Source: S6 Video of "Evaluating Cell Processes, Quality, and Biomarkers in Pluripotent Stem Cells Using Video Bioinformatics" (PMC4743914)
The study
The authors build software (StemCellQC) that segments human embryonic stem cell (H9) colonies in time-lapse phase-contrast videos and measures 24 shape, brightness and movement features. Colonies on Matrigel were filmed for 48 h in plain medium or with sidestream cigarette smoke solution (0.1 puff equivalent), and experts sorted them by health.

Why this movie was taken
It illustrates the solidity feature on one colony. Unstained, unlabelled cells, 10x phase contrast, BioStation CT incubator microscope; single panel. The lines are software overlays: red is the colony segmentation (the text says Otsu's method is used for solidity), white is its convex hull, like a rubber band stretched around the colony. Solidity is colony area divided by hull area; it approaches 1 as the outline becomes more convex. The treatment of this colony is not stated. No clock or scale bar is seen in the first and last frames; the dataset has 410 frames per 48 h, but this file's frame count differs, so the interval is uncertain.

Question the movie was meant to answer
How do the colony's outline and its convex hull change over time, if at all?

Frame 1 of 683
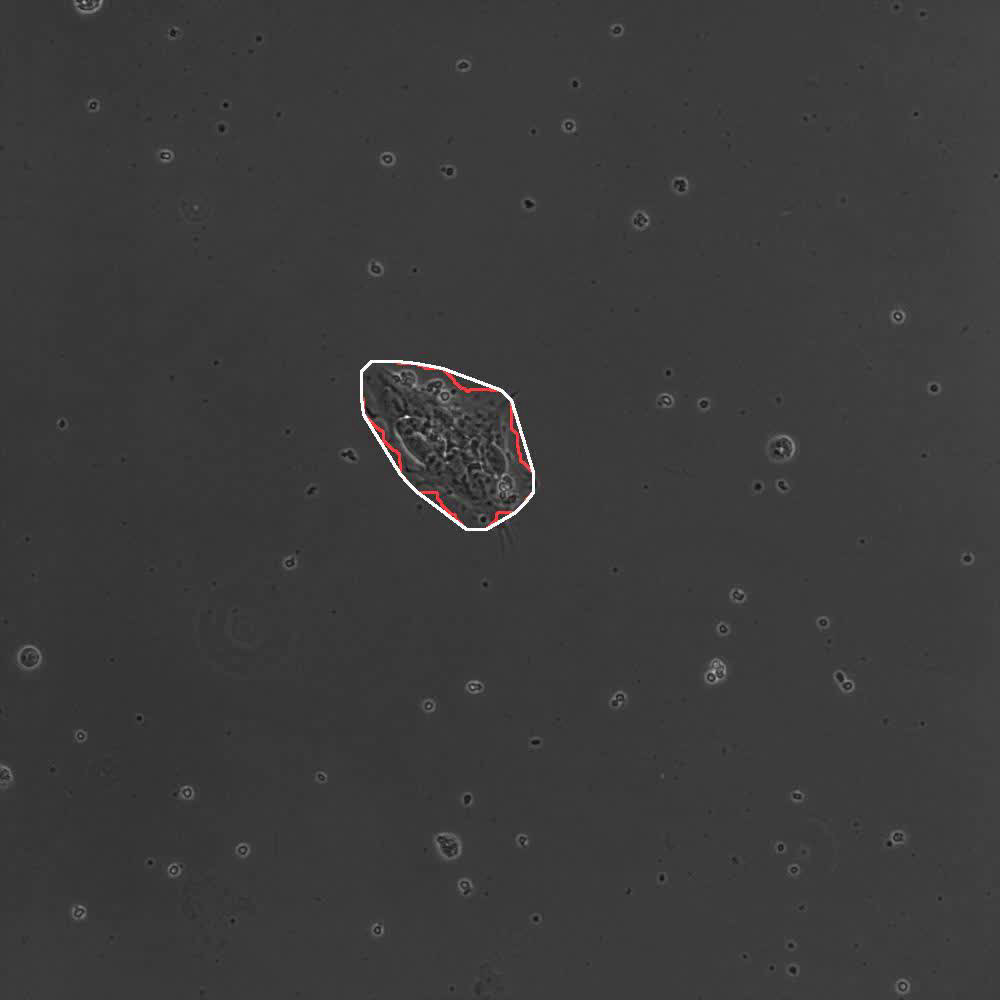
The system is a small colony of H9 human embryonic stem cells spread on Matrigel. In such colonies, E-cadherin junctions generally bind the cells into an epithelial-like sheet, while integrins grip the laminin-rich matrix. Actomyosin tension along the rim tends to round the outline, whereas lamellipodia of edge cells push it outward locally. The colony's shape therefore reflects a balance of cohesion, adhesion, protrusion, division and death, and solidity (colony area over hull area) tests how that balance shifts over time.

At the start the colony is attached and cohesive: a crowded, granular interior grades into thin, flat margins where edge cells have spread over the matrix. It is elongated and somewhat angular, but the segmented outline leaves the hull only in a few shallow bays between spread corners, so solidity is already high. Fine streaks just beyond the margin are probably retraction fibres or thin protrusions, suggesting an active edge, though one frame cannot show direction. A few round, phase-bright bodies on the colony may be dying, dividing or loosely attached cells. The rounded bodies scattered around it are probably unattached or dead cells and fragments left from plating; they do not reveal the colony's treatment.

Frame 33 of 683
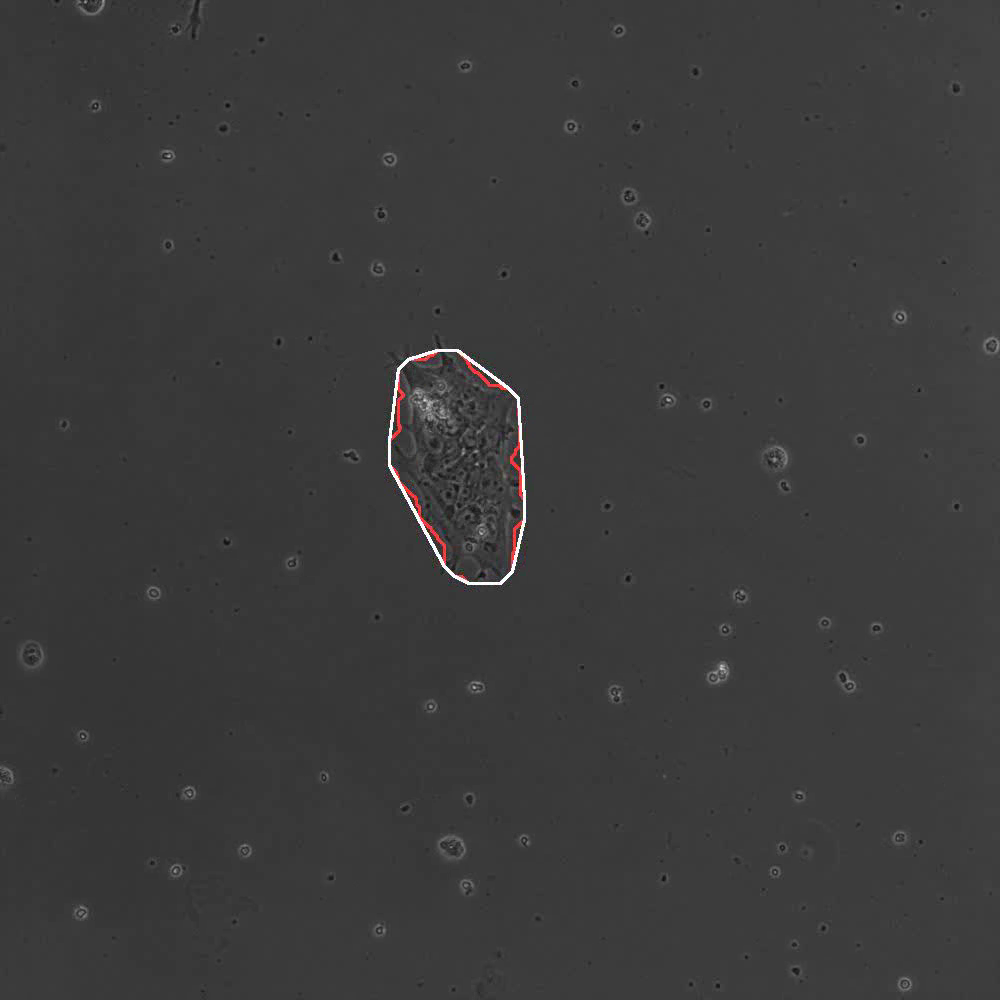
The colony is reshaping as one cohesive sheet, as edge cells advance at some corners and withdraw at others. It first pulls in its original pointed end and becomes more compact. Its opposite end then extends in fits and starts, lengthening, shortening and lengthening again, until the long axis has swung round and the footprint is roughly a fifth larger. Growth this uneven fits spreading and flattening on Matrigel better than proliferation, and no division can be identified.

Fine fibres appear at different corners in turn, supporting the earlier idea of an active rim. They probably mark matrix attachments left where lamellipodia retract, as actomyosin tension competes with integrin grip. Only shallow bays persist, and they keep moving, so the hull changes shape while solidity stays high: junctions appear to pull neighbours along with the leading cells.

Late in the interval, a phase-bright cluster becomes prominent near one end. These may be cells rounding up, piling up or dying; phase contrast cannot separate these.

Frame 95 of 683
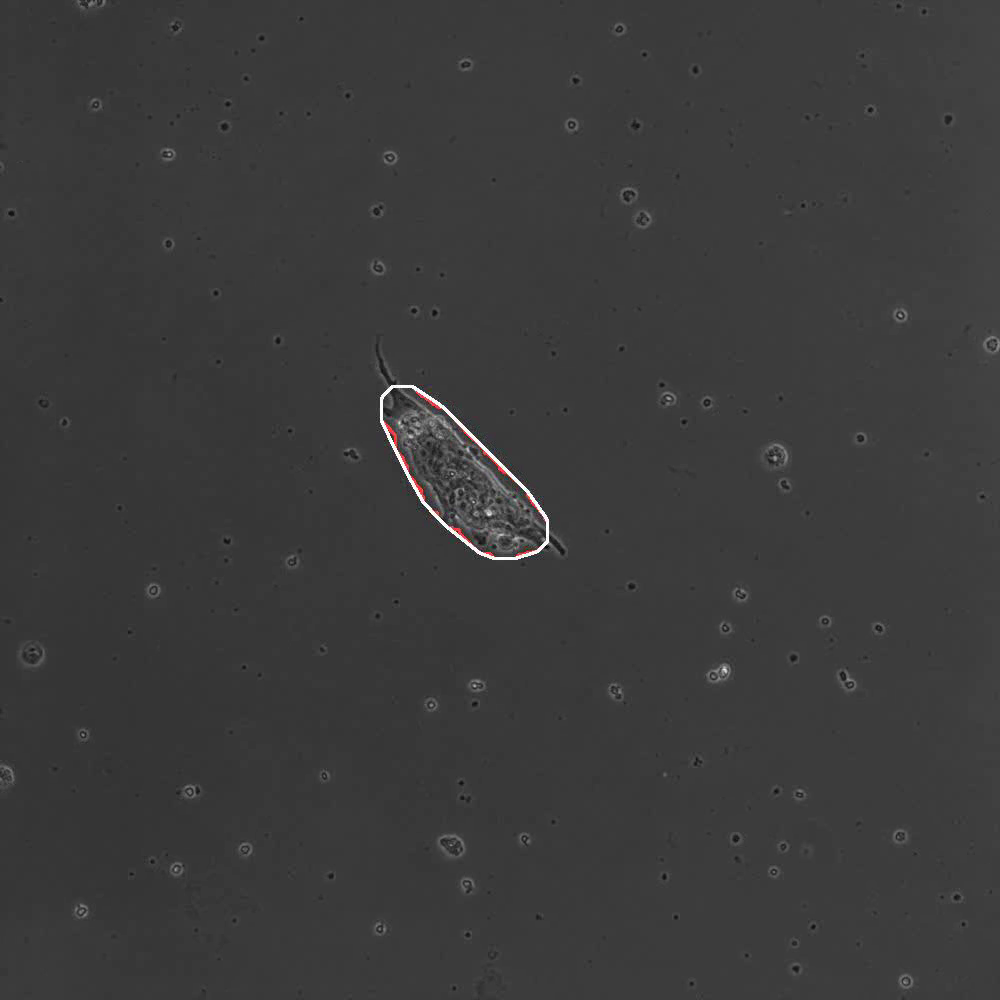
The colony first reaches outward along one flank, then contracts into a thick, taut spindle. Edge cells build a projecting corner with deep bays on either side, so solidity dips. Bays that curve inward between anchored corners are typical of a rim under actomyosin tension. The old far end then withdraws, the bays flatten, and the cell sheet narrows between two persistent attachments, losing over a third of its footprint. With no obvious shedding of cells and brighter, thicker-looking margins, this fits cells retracting and growing taller better than cell loss.

Dark tails now extend from both tips, probably retraction fibres or stretched processes of cells still gripping the Matrigel. The segmentation omits them, so the high final solidity makes the colony look smoother than it is. The earlier spreading was therefore not lasting growth but part of a reversible cycle. Why contraction prevails is unclear; the bright cluster has softened without clear evidence of death.

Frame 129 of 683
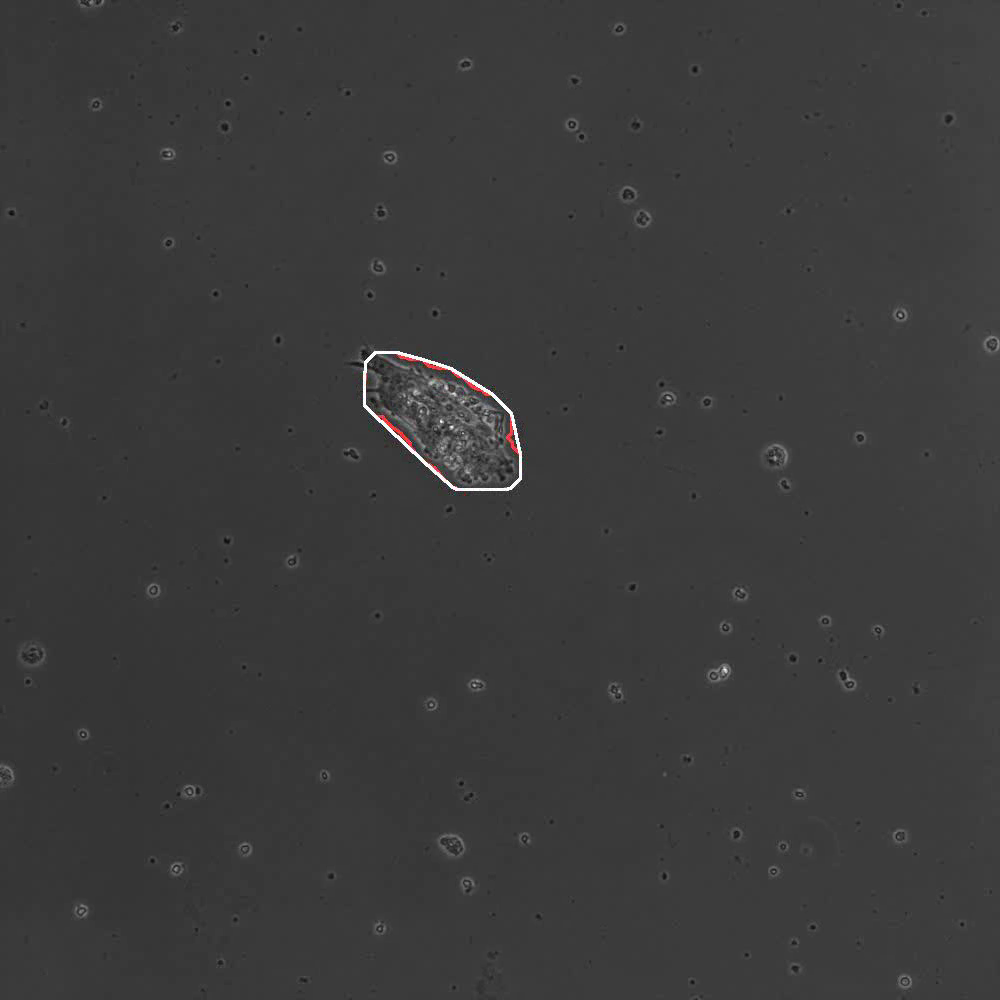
The colony runs through a second spread-and-contract cycle, this time ending with a net shift. Cells at both ends re-extend until the sheet is a long strip, and a shoulder bulges from one flank. Bays open beside the shoulder, lowering solidity as the edge bridges between advancing cells. The end opposite the long tail then withdraws abruptly, leaving a shorter, broader colony with flattened bays and solidity high again. The footprint returns to roughly its previous size, so this is again reversible spreading, not growth.

The tail-bearing end behaves differently: it withdraws briefly, exposing a longer tail, then advances into the ground the tail occupied and holds there. That tail was therefore probably a firm matrix anchor or guiding process, rather than just a passive remnant. When grip fails at the opposite end, actomyosin tension probably pulls the cells toward the better-anchored one, with junctions keeping the sheet intact. No division or shedding is identifiable.

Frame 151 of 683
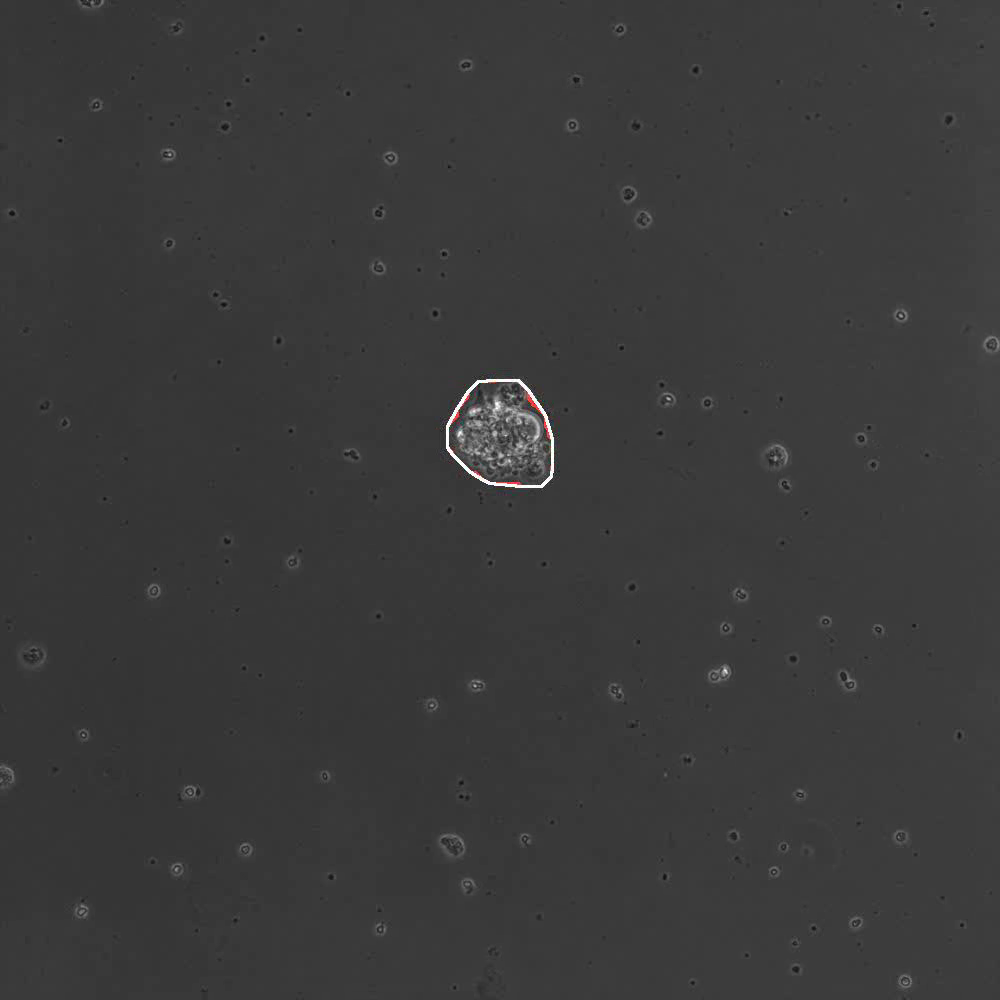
The colony now loses its grip at both ends in turn, rounds up and is carried sideways. The end opposite the tail withdraws first, leaving a teardrop of cells still held by fibres at the tail-bearing end. That end then lets go rapidly, its fibres are no longer visible, and the sheet pulls back the other way. Its anchor was therefore strong but temporary.

The footprint falls by a little over a third, while the interior becomes brighter and more mounded. With no obvious shedding, this points to cells drawing together and piling up, probably because actomyosin tension, held by intact junctions, outpaces adhesion. Stress-related rounding could look similar, and the cause is not shown.

Solidity stays high except for a small notch on one flank. The colony is not inert: thin, darker aprons emerge at two margins late on, probably edge cells spreading again. After the release the compact mass keeps going, moving nearly half its own width away from the lost anchor, so recoil gives way to travel as a unit.

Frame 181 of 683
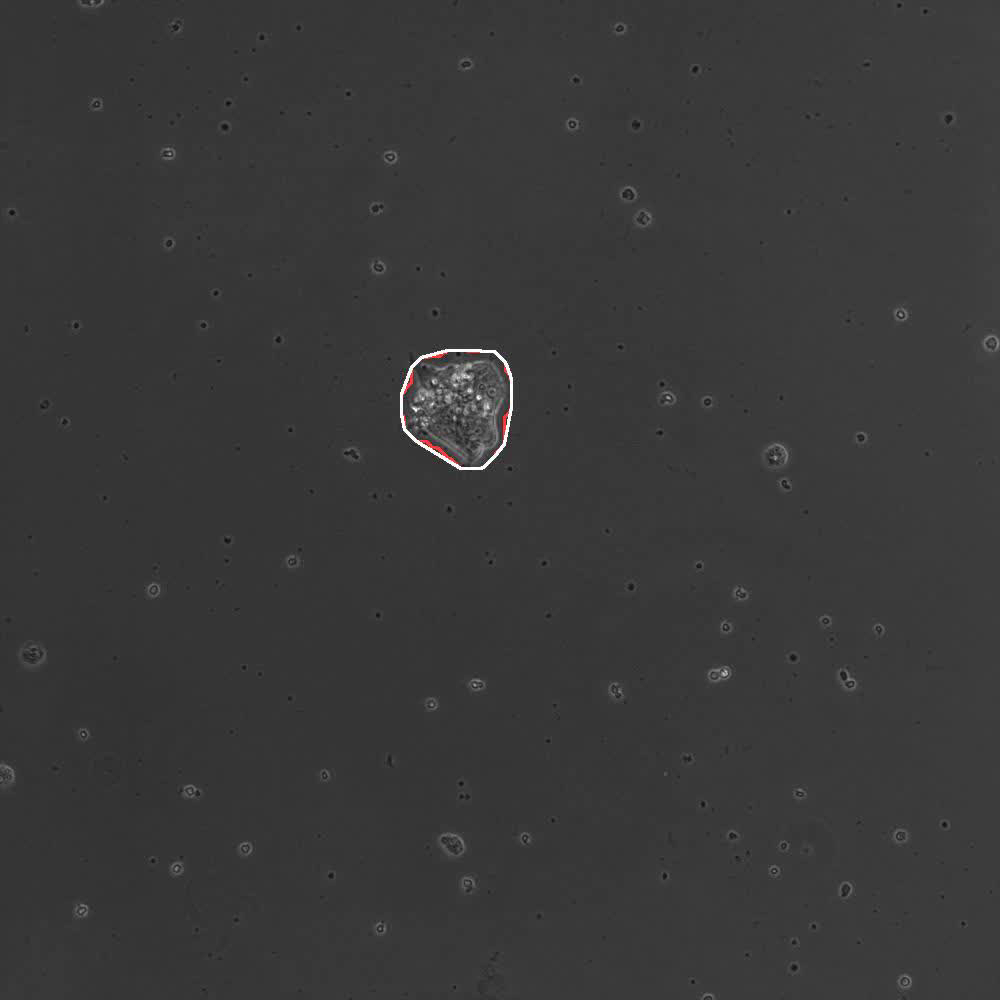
The colony recovers from its rounding by crawling and then spreading again. Edge cells first extend the thin apron seen earlier at one margin, and the mound follows into it while the opposite edge withdraws. This supports reading that apron as a leading lamella, with junctions passing its pull through the sheet. The cells then pause as a compact, nearly convex mass before a broad, thin sheet pushes out at the former rear, reversing the direction of advance.

As this end flattens, the bright bodies become concentrated in the other half of the colony, so relaxation is uneven. A bay opens along one flank and lowers solidity, then largely fills as cells push a new corner out sideways and the recently spread end narrows. The footprint ends modestly larger, and the colony has shifted by nearly half its width.

Re-spreading shows that the rounding was reversible and not terminal. Changing Rac-driven protrusion and Rho-driven contraction could explain these reversals, but neither is measured here. No division is identifiable.

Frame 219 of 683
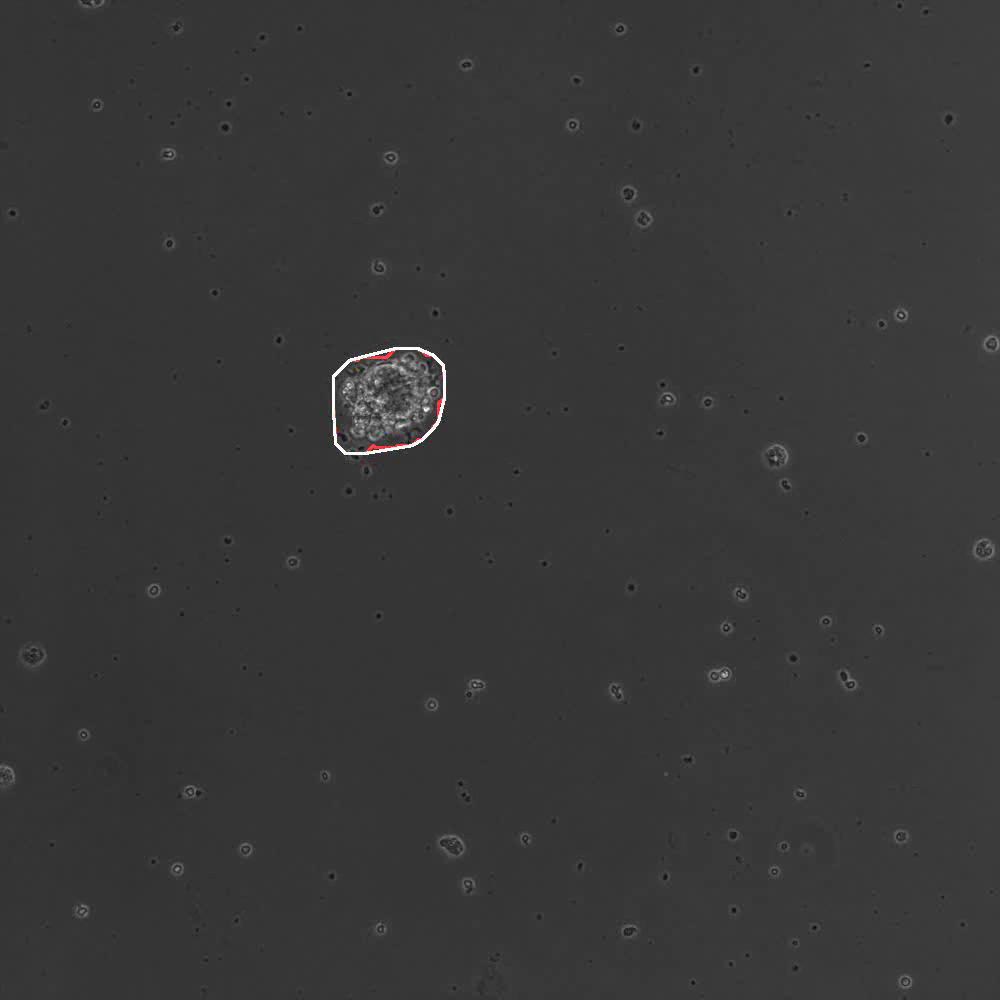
The colony is now crawling as one compact unit instead of stretching between distant anchors. Edge cells first draw in the recently spread corner and fill the flank bays, making the sheet nearly circular. Its trailing side then withdraws and the footprint narrows before thin margins re-spread. Apart from a brief backward step, the colony ends more than half its width away with its footprint largely restored. Probably traction at the advancing rim and contraction at the rear drive the move, with junctions holding the cells together; shallow bays keep solidity high.

During narrowing, a round domain with a bright rim appears inside the trailing half and widens; by the end its rim is fainter but still visible. It may be cells folding into a dome, a large bleb or swollen cell, or a fluid-filled cavity. Human pluripotent cells can form lumens elsewhere, and time-lapse work on hESCs recognises both dynamic and apoptotic blebbing [PMC8084167], but phase contrast cannot settle which this is.

The front also overlaps loose debris, uncovers it on the backward step, then approaches again, so the colony does not firmly incorporate it. No division is identifiable.

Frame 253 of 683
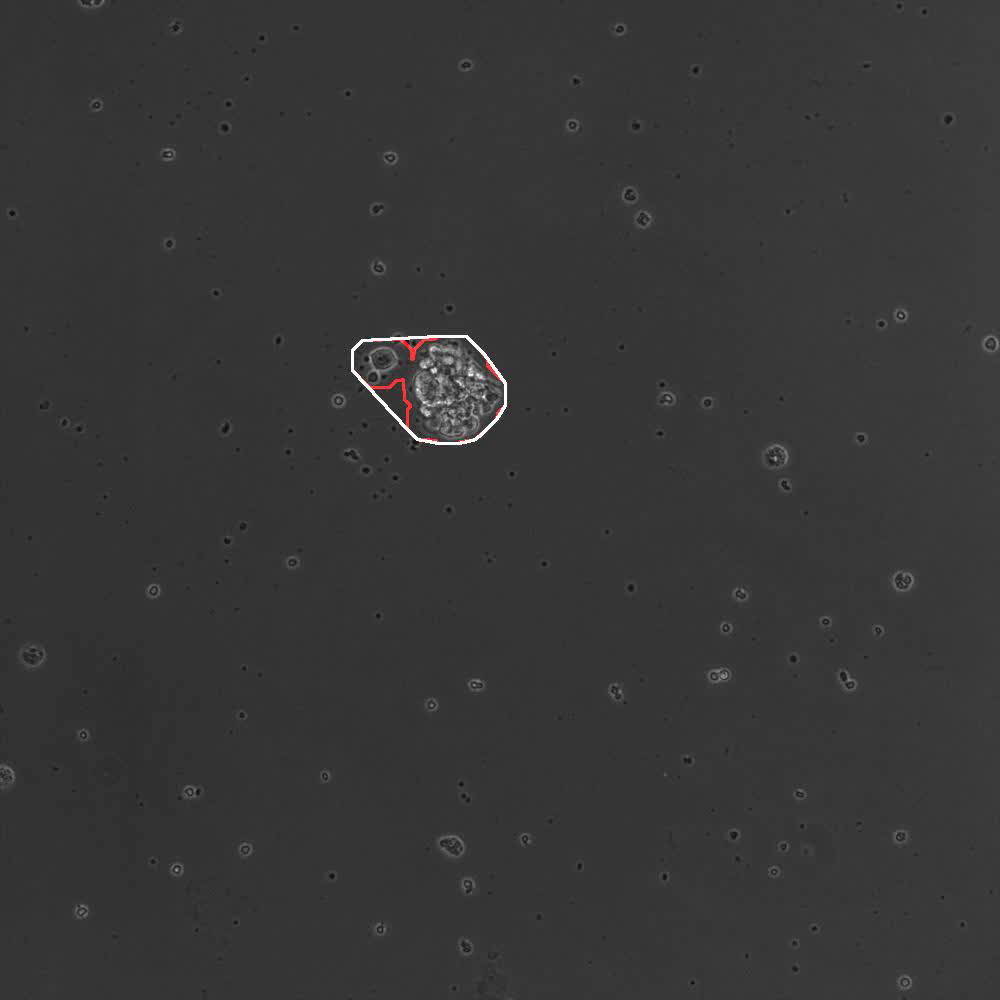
The colony stops moving as one compact body, and cells at one corner now lag behind the rest. It first stretches briefly toward a trailing corner, then draws that corner in and crawls on, leaving a round body and small debris where its edge had been. Whether that body was a shed cell or merely debris the sheet had covered is unclear.

Late on, the main mass moves away from another corner, where a large rounded cell and a smaller body become distinct. Deep bays open on both sides of a narrow, dim bridge, so solidity falls clearly, from about 0.96 to 0.90. Probably these cells keep their grip on the Matrigel while the others pull away, straining E-cadherin junctions. The bridge may be stretched cytoplasm, but the outline also leaves the cell out for one moment just before the end, so segmentation could be joining separate objects. Rounding could also reflect mitosis or early death.

The rimmed internal domain persists at first, and further round, rimmed bulges then appear beside it and at the margin. They come and go as the cells rearrange, which suits blebbing or rounded cells better than one lasting cavity.

